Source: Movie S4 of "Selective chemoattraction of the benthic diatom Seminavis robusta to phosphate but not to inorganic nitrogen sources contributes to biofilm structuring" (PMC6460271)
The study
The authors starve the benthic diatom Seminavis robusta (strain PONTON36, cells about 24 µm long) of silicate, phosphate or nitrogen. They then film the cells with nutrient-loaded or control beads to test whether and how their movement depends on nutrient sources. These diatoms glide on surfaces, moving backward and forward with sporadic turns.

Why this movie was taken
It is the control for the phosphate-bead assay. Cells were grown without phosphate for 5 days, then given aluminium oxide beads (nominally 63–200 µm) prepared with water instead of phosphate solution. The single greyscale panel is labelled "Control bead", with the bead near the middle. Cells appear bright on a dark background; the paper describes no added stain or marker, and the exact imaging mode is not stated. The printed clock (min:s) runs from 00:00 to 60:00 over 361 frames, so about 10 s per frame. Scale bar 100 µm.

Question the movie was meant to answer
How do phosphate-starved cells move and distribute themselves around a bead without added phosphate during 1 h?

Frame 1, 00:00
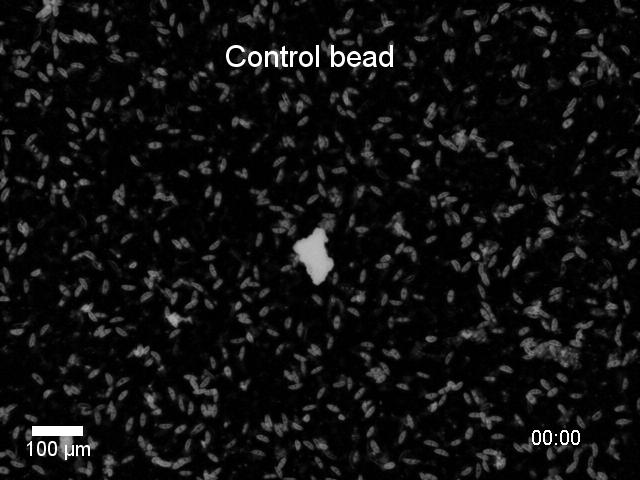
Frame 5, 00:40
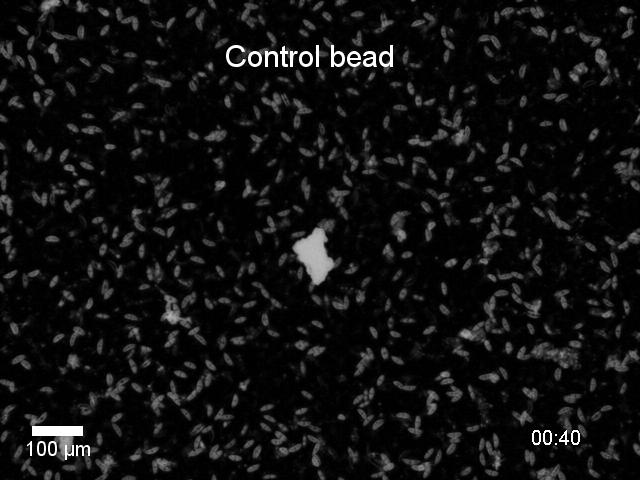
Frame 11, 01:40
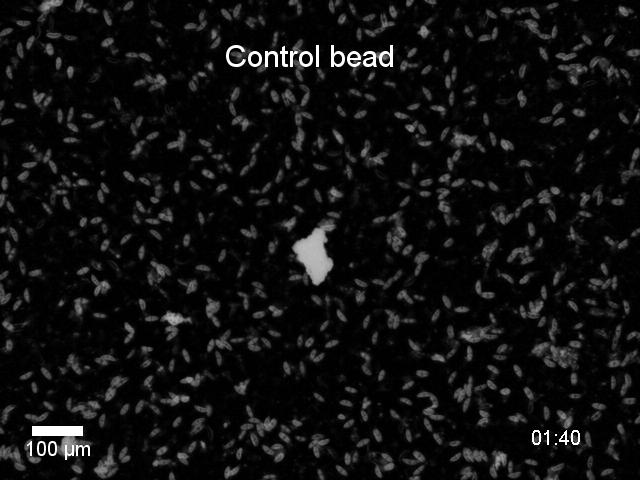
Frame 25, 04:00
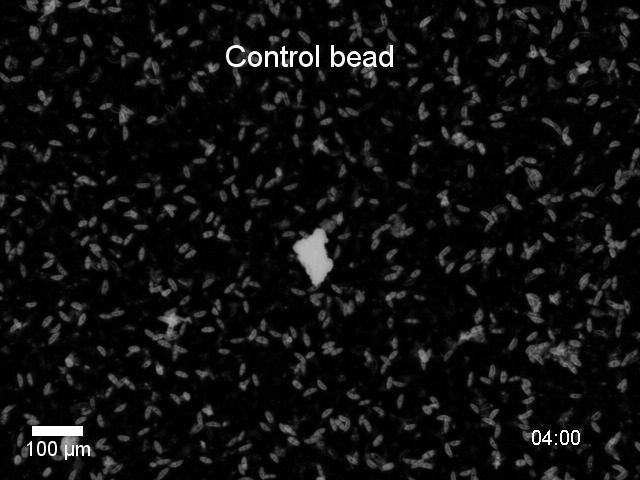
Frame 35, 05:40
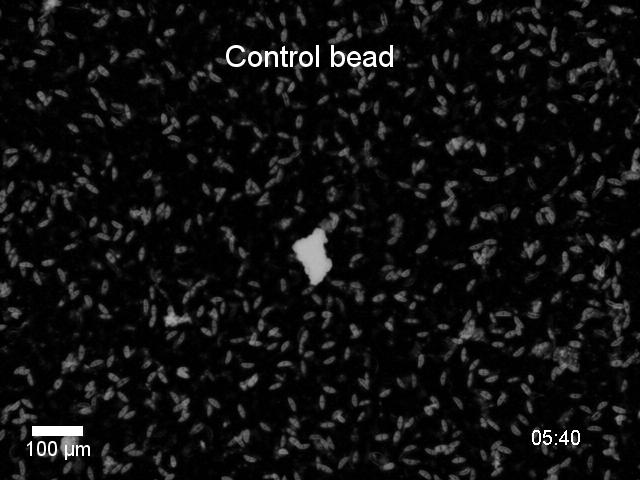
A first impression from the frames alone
Population-wide pause and partial recovery of gliding with nothing visible added. Counts in the notes show about a fifth of well-separated cells holding still over 10 s at the start, about 56% near 23:00 and about a third at the end. The change is field-wide, so bare aluminium oxide does not explain it. Some cells stop, rest for minutes and leave again, so the motile share changes reversibly. Guesses for the cause are recovery from pipetting, response to imaging light, a shared rhythm, or a signal or mucilage built up by the dense population. An hour-long dip in a negative control matters because accumulation assays depend on how many cells move.

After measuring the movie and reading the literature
Share of gliding diatoms falls, then partly recovers
In one control film the share of separate gliding diatoms that moved within 10 seconds fell from 75% to 43% in 22 minutes and came back to 66%, across most of the field, and the study's other three films show swings of similar or larger size with different timing; the cause is untested.

The cause cannot be tested here: there is one control movie, no no-bead dish, and no light or temperature record. What follows is a measured change with an inferred cause.

Seminavis robusta glides on surfaces, and this movie should show phosphate-starved cells unaffected by a bare bead. They show no visible attraction, yet the population is not steady. Among about 300 separate cells per frame, scored by one fixed rule, 75% moved within 10 s at the start, 43% at 22 minutes and 66% at the end. Three thresholds and raw frame correlation give the same shape; focus, brightness and drift do not explain it. Ten of 12 tiles and all five distance bins fall and return; two corner tiles do not clearly return. In 1,200 simulated runs with constant stopping and starting rates none recovered by 20 points.

Single cells are weaker evidence. At 26.7 minutes, 98 of 193 resting cells lay where the surface was empty before and again after, but that is an upper bound: by eye only about 5 of 20 crops clearly show a long rest ended by leaving.

All four movies swing, and none of the other three repeats the 22-minute dip. In the phosphate movie 11% move at 9 minutes and 61% at the end. One nitrogen movie wakes only after 40 minutes; the other peaks at 52% and sinks to 19%. A single response to lamp or elapsed time does not fit simply. Waking is earliest near the phosphate bead and latest farthest away, though not strictly in order, whereas the late waking in the nitrogen movie is simultaneous. S4 shows no such order, so bead chemistry is unlikely there.

The dish's recent history is my preferred cause, at about even odds. The group earlier avoided light-dark changes because they interfere with motility, but also found no change in motile share an hour after a blank addition.

The paper gives no moving share. It calls control speed variable without pattern, and its plotted speeds, from 15 tracked cells in each of three movies, show no trough at 20-27 minutes; speed of selected tracks is a different quantity. The nearest known work measured motile share the same way, before and after silicate. Left as new is one unstimulated, hour-scale fall and recovery.

For the assay, the phosphate and control movies start from 27% and 75% moving. Part of the reported 20-minute delay may therefore be time to start gliding; that is inference from one movie each.

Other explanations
1. Imaging or segmentation artefact: <3%. Against: steady intensity, sharpness and drift, three thresholds, raw correlation agrees.
2. One fixed response to lamp or elapsed time in every well: 10%. For: early fall in 3 of 4. Against: later courses run opposite ways; starvation and nutrient differ, so not excluded.
3. Bead chemistry in S4: 5%. Against: all five bins fall together. For: the innermost dips least, though with wide intervals. Positive control for spatial order, S1: 40% moving first exceeded (after 6 min) at 13.5, 18.7, 22.3, 21.8, 24.3 min from inner to outer bin, versus 47.0, 48.7, 47.0, 45.8, 47.2 min in the first dN movie. The S1 order is not strictly monotonic and its inner bin started higher, so bead accumulation may bias it.
4. Signal or mucilage made by the dense film: 12%. No density series; the return needs decay or adaptation.
5. Shared rhythm: 8%. At most about one swing per hour, so periodicity is untestable.
6. Independent cells at constant rates: <1%; 0 of 1,200 simulated runs.
The remaining roughly 12% is unassigned.

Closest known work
Nearest: PMC4742965 (opened, passages). Same species; motile share scored by overlaying two photos 15 s apart, almost our measure. It falls within 1 h of silicate addition, not after blank addition (P = 1.00), and continuous light was used to avoid light-dark effects. What is left as new: a minute-by-minute fall and recovery in an unstimulated dish, one movie only. Its blank result argues against a general lasting handling effect but does not sample between.
PMC11962607 (opened, passages): S. robusta among five species; only a subset motile; Stop is one of four states with measured dwell times. No hour-scale dish-wide change in the passages read.
PMC10864569 (opened, passages): another diatom in strong light; individual speeds vary over 32 min; no collective pause in passages read.
PMC10547550 (opened, passages): cells on existing mucilage trails glide faster; no synchronous pause.
PMC6331598 (opened, passages): nutrient and pheromone searching by S. robusta; nothing matching in passages read.
Searches for synchronised or oscillating motile share gave no match.

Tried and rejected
Focus, brightness, drift and repeated frames as cause. Bead-centred effect in S4. One common time-course for all dishes. Constant-rate chance. Speed from pair displacements: too noisy (one window 0.13 um/s), no claim. Rest-chain count: inflated by collisions and debris. Pose-match rest count: broken by nudges. First segmentation run returned nothing. SI figure images not viewable.

